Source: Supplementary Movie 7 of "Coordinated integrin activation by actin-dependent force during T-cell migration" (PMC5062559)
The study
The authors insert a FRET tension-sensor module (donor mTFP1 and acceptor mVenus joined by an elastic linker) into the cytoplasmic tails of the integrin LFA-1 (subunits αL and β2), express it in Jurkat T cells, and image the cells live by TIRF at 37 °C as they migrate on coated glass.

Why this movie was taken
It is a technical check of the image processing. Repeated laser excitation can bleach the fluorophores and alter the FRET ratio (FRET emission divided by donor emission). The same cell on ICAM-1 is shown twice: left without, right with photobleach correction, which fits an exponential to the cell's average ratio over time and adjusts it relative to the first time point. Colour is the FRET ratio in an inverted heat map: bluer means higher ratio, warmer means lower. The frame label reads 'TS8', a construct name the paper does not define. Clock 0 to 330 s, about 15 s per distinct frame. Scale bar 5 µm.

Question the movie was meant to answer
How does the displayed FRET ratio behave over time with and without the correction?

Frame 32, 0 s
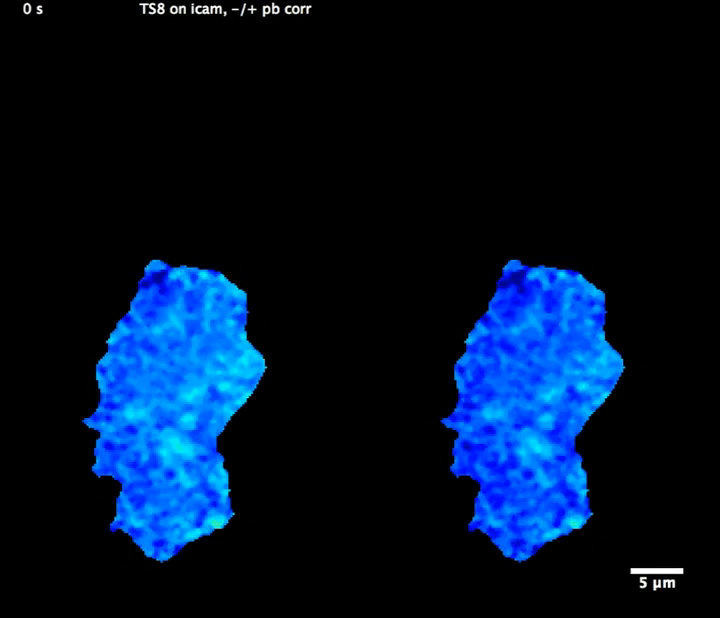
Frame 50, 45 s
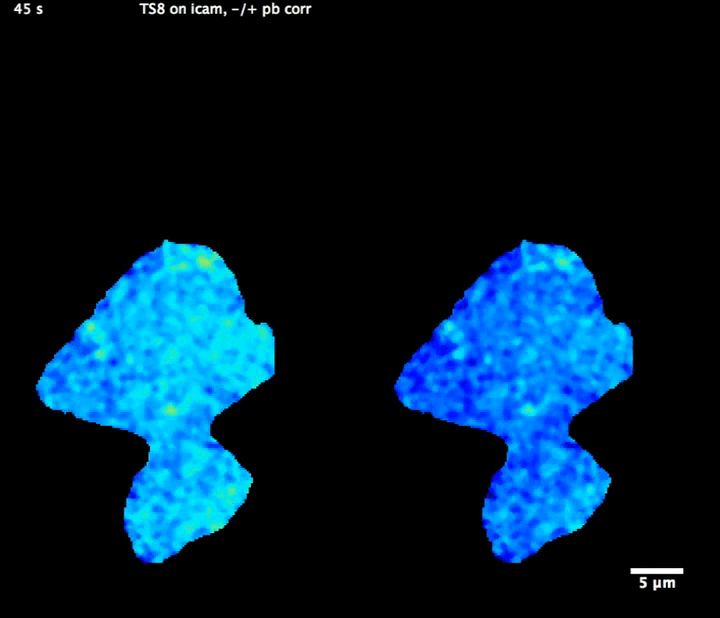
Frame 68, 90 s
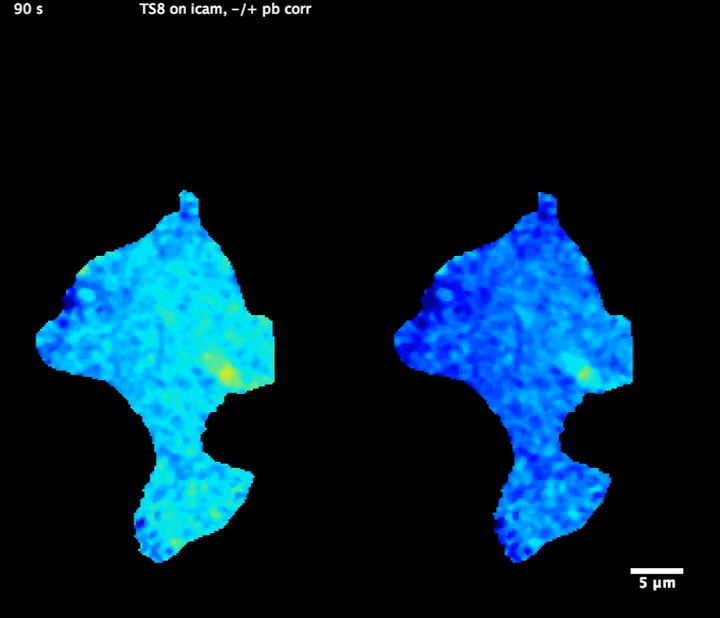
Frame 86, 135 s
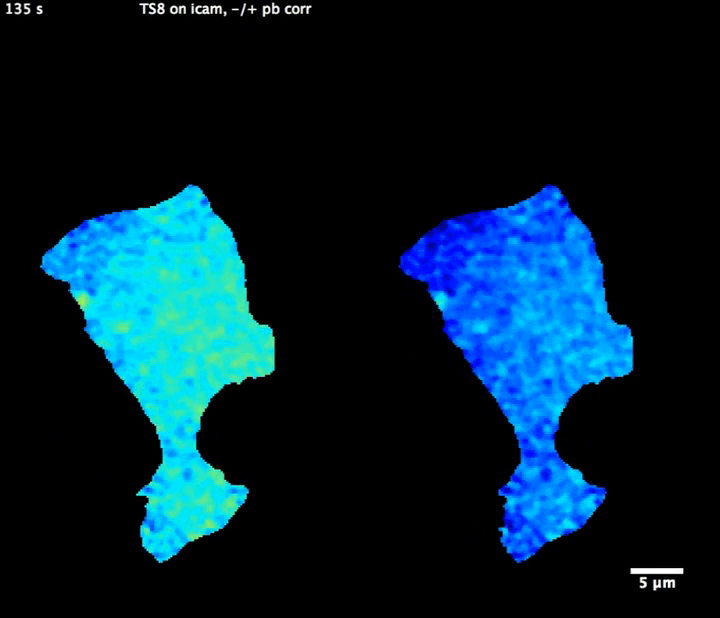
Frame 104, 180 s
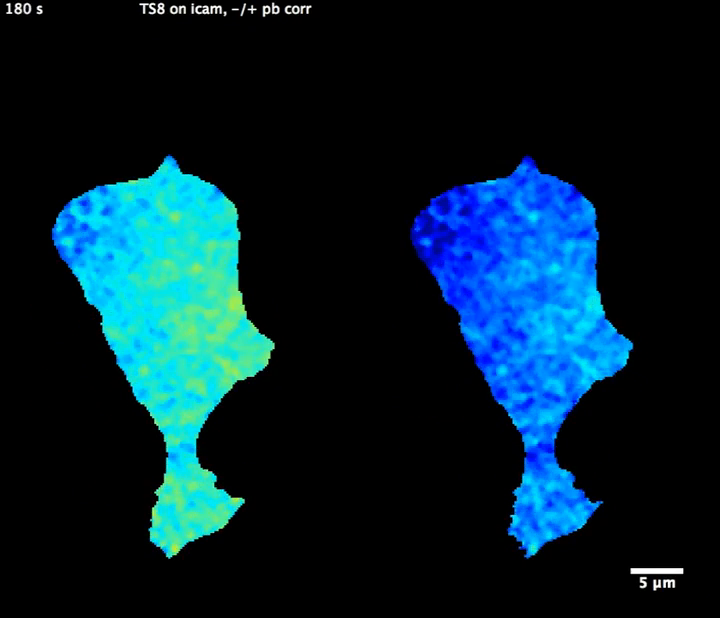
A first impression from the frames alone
The ratio map may record how long membrane has been in the TIRF field, so one whole-cell correction would be wrong locally. The frames show that freshly placed contact (flank lobe, wedge, leading spike, and the late flank protrusion when it appears) tends to read high. Regions held from the start (bulge side, and the rear lobe later on) become among the lowest. The flank-to-bulge contrast also grows as the uncorrected average falls. TIRF bleaches only sensor close to the glass, and bound LFA-1 exchanges slowly. Inference: new contact could bring in unbleached mVenus from the upper membrane while anchored sensor accumulates bleaching, producing a contrast that resembles low load in front and high load behind. A cell-average correction cannot remove this. Against it, some contrast exists at 0 s, the long-held waist reads high for much of the movie, and the leading knob reads low at 285 s.

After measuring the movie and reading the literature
High-FRET front in force-free sensor: mostly not age
In a T cell carrying a sensor that cannot feel force, one flank and the margin keep a higher FRET ratio after bleach correction, but membrane about to leave the glass reads almost as high as membrane that has just arrived, so time under the laser is unlikely to be the main reason.

No raw channels or laser-dose series exist here, so the cause cannot be tested directly. What can be tested is whether the ratio map behaves like a record of contact time.

The cell in Movie 7 carries TS8, the C-terminal b2 control that cannot feel load. Figure 7h, Supplementary Fig 7 ('cell 2') and the review file agree. A pattern in its ratio is therefore unlikely to be tension.

The contrast is real. The left flank lies above the cell mean by 7 index units at 0 s and 22 at 330 s, and the rear lobe sinks from +2 to -12. The correction levels the average but leaves the pattern. New edge contact exceeds stable edge in 15 of 15 frames, by 12.7.

Contact time does not explain most of it. The gradient is present at 0 s, and membrane held from start to end, all of one age, carries a gradient of similar size at both ends of the movie. New right contact at 15 s is low. Most telling, old membrane about to leave reads +10.9, in 13 of 13 frames. A contact-time record planted on the same outlines gives departing membrane a quarter or less of the new excess; here it is 0.86. Beside nearby stable edge the new excess shrinks to +1.2, 8 of 13 frames.

Some evidence points the other way. New left contact enters close to the starting ratio through 210 s. New right contact is high when pooled, 13 of 15 frames. The dwell coefficient stays above zero (0.09-0.13), and a half-strength record blurred by diffusion would pass the local test. A minor fresh-sensor share is therefore open.

Elsewhere, new contact is high in 4 of 7 independent clips, and departing edge is high too in 3 of those 4, including the only other b2-TS8 cell (29/29 and 26/27 frames). F754A differs: new high in 6 of 7 frames, departing in 1 of 7. TS3 and TS5 clips are weak or variable. Movie 3b is the same cell and adds nothing.

The paper plots a positive ratio-protrusion correlation in this control, without explanation, and takes force from first frames only. False ratio gradients at thin edges are known with an inert probe (PMC8418531); whether that acts here is inference.

Reading: a non-tension bias of position and edge in the two TS8 cells measured, not mainly contact age. Whole-cell correction left it in place.

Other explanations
1. Contact-age bleaching as the MAIN cause: about 15%. For: entry values near the unbleached level; dwell-alone coefficient 0.51 (0.41-0.63); contrast grows. Against: 0 s and equal-age gradients; departing edge high; local new excess +1.2, where a planted half-strength unmixed signal gives +8.5; left excess of the 75-120 s cohort hardly decays (+25.8 to +23.4 over 210 s).
2. The same as a MINOR part: about 50%. A planted half-strength signal blurred over about 1.5 um, as lateral diffusion might do, gives +9.0 overall and only +2.6 locally, so the local test does NOT exclude it; it gives only +2.0 for departing edge, so it cannot explain that. Dwell coefficient with position covariates is 0.13 (0.08-0.17) or 0.09 (0.04-0.13), but age and position are collinear.
3. Polarity-linked property of the sensor's surroundings (height, crowding, pH): about 15%. F754A, new +10.1 and departing -10.4, would fit this or rival 2. Untested.
4. Local tension: about 3% (control sensor).
5. Display or compression: about 2%; panels agree, r 0.78-0.95.

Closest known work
Nearest opened: PMC8418531 (passages). Background subtraction and noise make false ratio gradients near thin cell edges, shown with an inert biosensor. Same kind of artefact; differs in probe, cell and optics, and its mechanism is not shown to act here.
- PMC5062559 (source; opened): Supp Fig 6a plots ratio higher with protrusion in cTerm; Supp Fig 7 gives the correction. No contact-age analysis.
- PMC2517613 (abstract only): diffusion distorts FRET biosensor maps.
- PMC6271172 (abstract only): pixel-wise bleach-rate fitting in membranes.
Left as new: only the arrival-versus-departure comparison in this control cell, a technical point.

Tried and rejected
- A check's impression that right-side new contact is neutral late: only partly upheld; pooled over frames and the whole right side it is +11.8, 13 of 15 frames.
- Side-matched departing edge: left +5.7 (11 of 12 frames), right +9.2 (11 of 12), so side mix does not create the effect.
- Locally matched test alone: insensitive if sensor mixes over about 1.5 um.
- 195 s notch as a natural reset: refilled patch +3.8 over its ring against +1.5 before; straight edges suggest a mask error, not used.
- Within-pixel slope -1.2 index per ln(dwell): small, no model null run.
- Static field gradient alone: Movie 1b has a central low patch instead; flat-field correction applied.
- First script in a check returned nothing; redone in checks.
- Slight differences in departing counts (12 in a check) come from the minimum-pixel rule.

